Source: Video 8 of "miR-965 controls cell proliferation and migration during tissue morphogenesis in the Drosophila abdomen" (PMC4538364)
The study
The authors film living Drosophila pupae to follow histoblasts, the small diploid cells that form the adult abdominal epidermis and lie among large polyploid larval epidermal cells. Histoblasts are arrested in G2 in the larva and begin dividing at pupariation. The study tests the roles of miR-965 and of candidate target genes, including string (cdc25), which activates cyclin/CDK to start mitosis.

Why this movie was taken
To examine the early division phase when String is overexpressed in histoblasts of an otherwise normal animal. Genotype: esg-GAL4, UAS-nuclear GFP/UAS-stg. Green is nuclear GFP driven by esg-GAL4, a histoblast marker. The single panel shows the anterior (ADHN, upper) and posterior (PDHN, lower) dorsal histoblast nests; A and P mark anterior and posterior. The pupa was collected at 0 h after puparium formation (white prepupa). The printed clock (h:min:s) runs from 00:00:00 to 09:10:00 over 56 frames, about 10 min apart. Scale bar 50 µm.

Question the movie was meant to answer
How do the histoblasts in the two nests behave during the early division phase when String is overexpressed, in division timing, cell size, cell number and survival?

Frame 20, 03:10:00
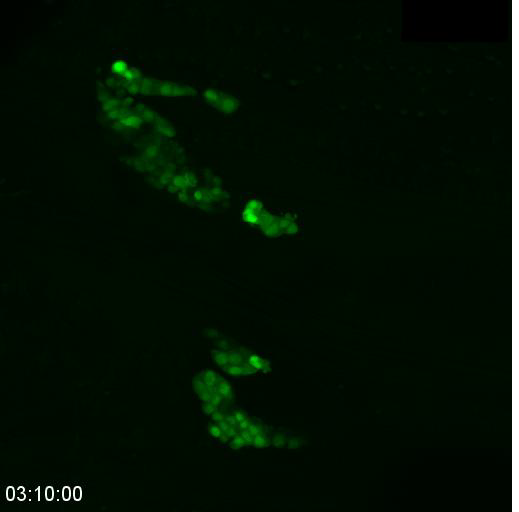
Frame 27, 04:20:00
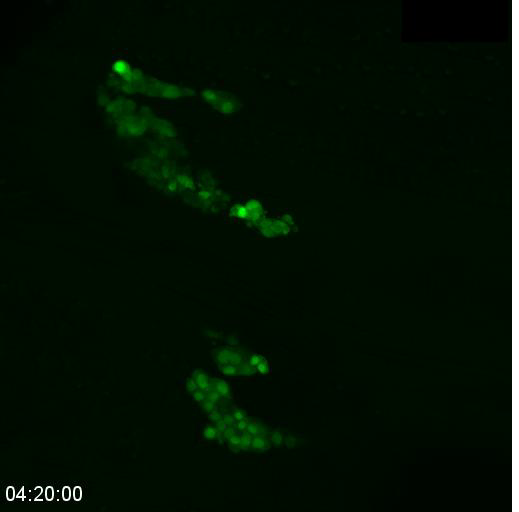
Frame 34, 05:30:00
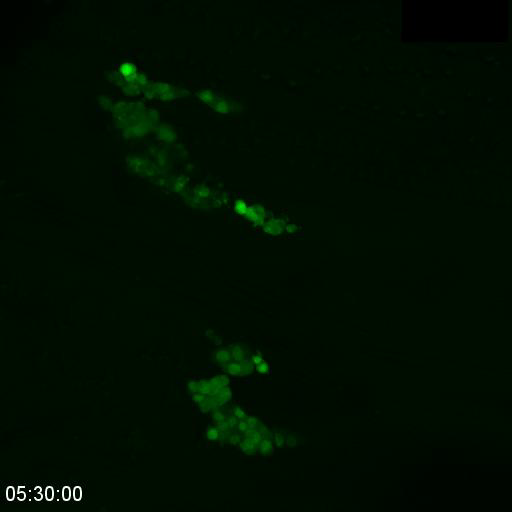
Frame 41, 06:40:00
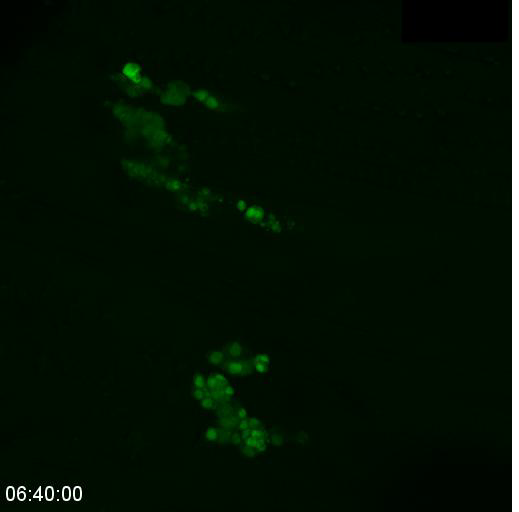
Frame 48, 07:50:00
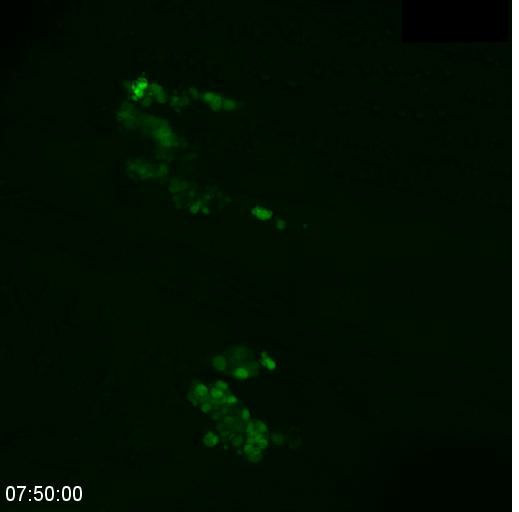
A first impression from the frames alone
Two cell groups blend into one even profile and then emerge as small unequal bodies, suggesting death linked to mitosis. Seen in the frames: in the end group, separate nuclei at 03:10 become one nearly uniform profile by 03:30-03:40, then lumpy with granules by 04:10 and small round bodies by 04:40-04:50. On the anterior edge, a smooth, even profile at 06:30-06:40 becomes dim irregular pieces by 07:00. PDHN patches also go even, but resolve into round nuclei. Known: nuclear GFP spreads through the cell while the envelope is permeable in mitosis. Inference: the same entry step may end in daughters in the PDHN and in death in the ADHN, as expected if histoblasts enter mitosis with too little mass or incompletely replicated DNA. Loss of envelope integrity during apoptosis would also make GFP even, with no mitosis involved.

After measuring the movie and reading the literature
Some fly cells even out, then fall apart
In one fly pupa given extra String, a driver of cell division, two clear cell groups spread their nuclear marker through the cell, as dividing cells do, and then broke into small uneven pieces; whether they were truly dividing could not be tested.

The decisive tests, a chromosome marker and a caspase reporter, do not exist for this movie. What can be established is the sequence of shapes.

Histoblasts rest in G2 and begin rapid divisions at pupariation. With nuclear GFP, mitosis appears as a temporary loss of the bright nucleus: GFP fills the rounded cell, then nuclei reappear. One measured control cell goes from CV 0.31 to 0.12-0.14 for about 30 min, then nuclei return.

In the String-overexpressing animal, 2 of 2 posterior patches go even at about frames 32-36 and end as round nuclei by eye, although peak counts do not rise. In the anterior nest, 2 of 4 even-then-fragment episodes are clear. The middle group becomes one smooth, rounder profile at frames 39-41 and irregular pieces by 43-45. The bright cell at the tip, missed by the first reader, spreads in the same frames: peak 231 to 160, half-maximum area 104 to 185 px, total signal nearly kept, then a cluster of bodies at 42-48. Neighbouring nuclei stay sharp, so focus is not the cause. The distal group also goes even at 21-23 and breaks up, but debris is there beforehand and cells overlap.

The observation is real; its reading is only partly supported. Rounding, shared timing and a phase about as long as control mitosis favour mitosis ending in death. Against it, the middle group's CV falls gradually from frame 34, its even phase (0.19-0.21) is less even than control mitosis, and its peak/median ratio shows no clean dip. Apoptosis also makes the nuclear envelope leaky early. I put mitosis-linked death at about 0.5 and apoptosis alone at about 0.38.

The proposed cause is untested, and excess String does not look necessary. Under miR-965 overexpression, described as early division arrest, 1 large cell loses its distinct nucleus at frame 42 (peak 249 to 185, CV 0.32 to 0.23, area unchanged), stays round to 46 and breaks into unequal pieces at 47. The mutant death movie has 1 plausible case among much death without a clear even phase. Sampled control and mutant division frames show none.

The paper states asynchronous division and apoptosis for this movie, and its figure supplement shows the same animal. The passages read do not link the two within a cell. Death after premature mitosis is well known elsewhere. This is a new instance of a known kind, from three clear episodes in two animals.

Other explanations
A. Apoptosis with caspase- or Bax-driven loss of the nuclear barrier, no mitosis (about 0.38). For: envelope leakiness is an early apoptotic event (PMC7184752); paper reports apoptosis; gradual CV fall and incomplete evenness; Video 12 shows the sequence where division is largely arrested. Against: shared timing of middle group and tip; duration close to control mitosis. The movie cannot exclude it.

B. Division into small daughters that die later, or multipolar division (about 0.1; most plausible for the distal group, whose f29-31 bodies are round and similar in size). Against for middle and tip: several irregular bodies within 10-20 min, no paired stage.

C. Defocus, overlap or bleaching (<0.05 for middle and tip): stable sharpness, sharp neighbours, tip signal kept. Overlap remains possible in the distal group.

D. Imaging damage or a sick pupa as the reason for death (compatible with the above, about 0.2). ADHN area falls from about 9,400 to 4,400 px; one animal only; the control filmed similarly does not show it.

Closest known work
NEAREST OPENED: PMC4538364 (source, passages read): same movie; asynchronous division and apoptosis stated. Left as new: the order within a cell, even GFP first and fragments after, in 2 clear episodes here and 1 cell in Video 12.

PMC2672598 (Ninov 2009, passages read): same cells; String drives exit from G2, fast cycles with falling cell size, stored Cyclin E; larval String overexpression gives premature proliferation and overgrowth. No String-induced death in the passages retrieved.

PMC7184752 (review, passages read): envelope permeability rises early in apoptosis, the basis of rival A; not histoblasts.

Not opened, abstract openings only: PMC8656038 (mitotic catastrophe review); PMC9635308 and PMC4673251 (WEE1/CHK1 inhibition, premature mitosis and mitotic catastrophe in human cells): same idea, different organism and evidence; PMC5953539 (fly tracheoblasts, precocious mitosis after ATR/Chk1 loss).

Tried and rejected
Whole-ROI CV and peak counts do not separate daughters from debris in crowded patches: PDHN and distal masses give similar curves and no rise in count, so the claim rests on the middle group and tip. The first control-cell box clipped the cell; re-boxed in a check, the same measure finds the visible mitosis. Area above a fixed threshold missed the tip's spread; half-maximum area showed it, a measure chosen after the first failed. Late tip signal loss in a check came from drift out of a fixed box; a moving window kept most of it to f48, so the tip gives no evidence of rapid clearance. Video 3 is partly saturated and has no printed clock, so no timing was taken. Video 12 evenness is partial (CV 0.32 to 0.22-0.28) and its peak was partly saturated before f42, so its true drop is at least that measured. Defocus and saturation rejected as causes in Video 8.

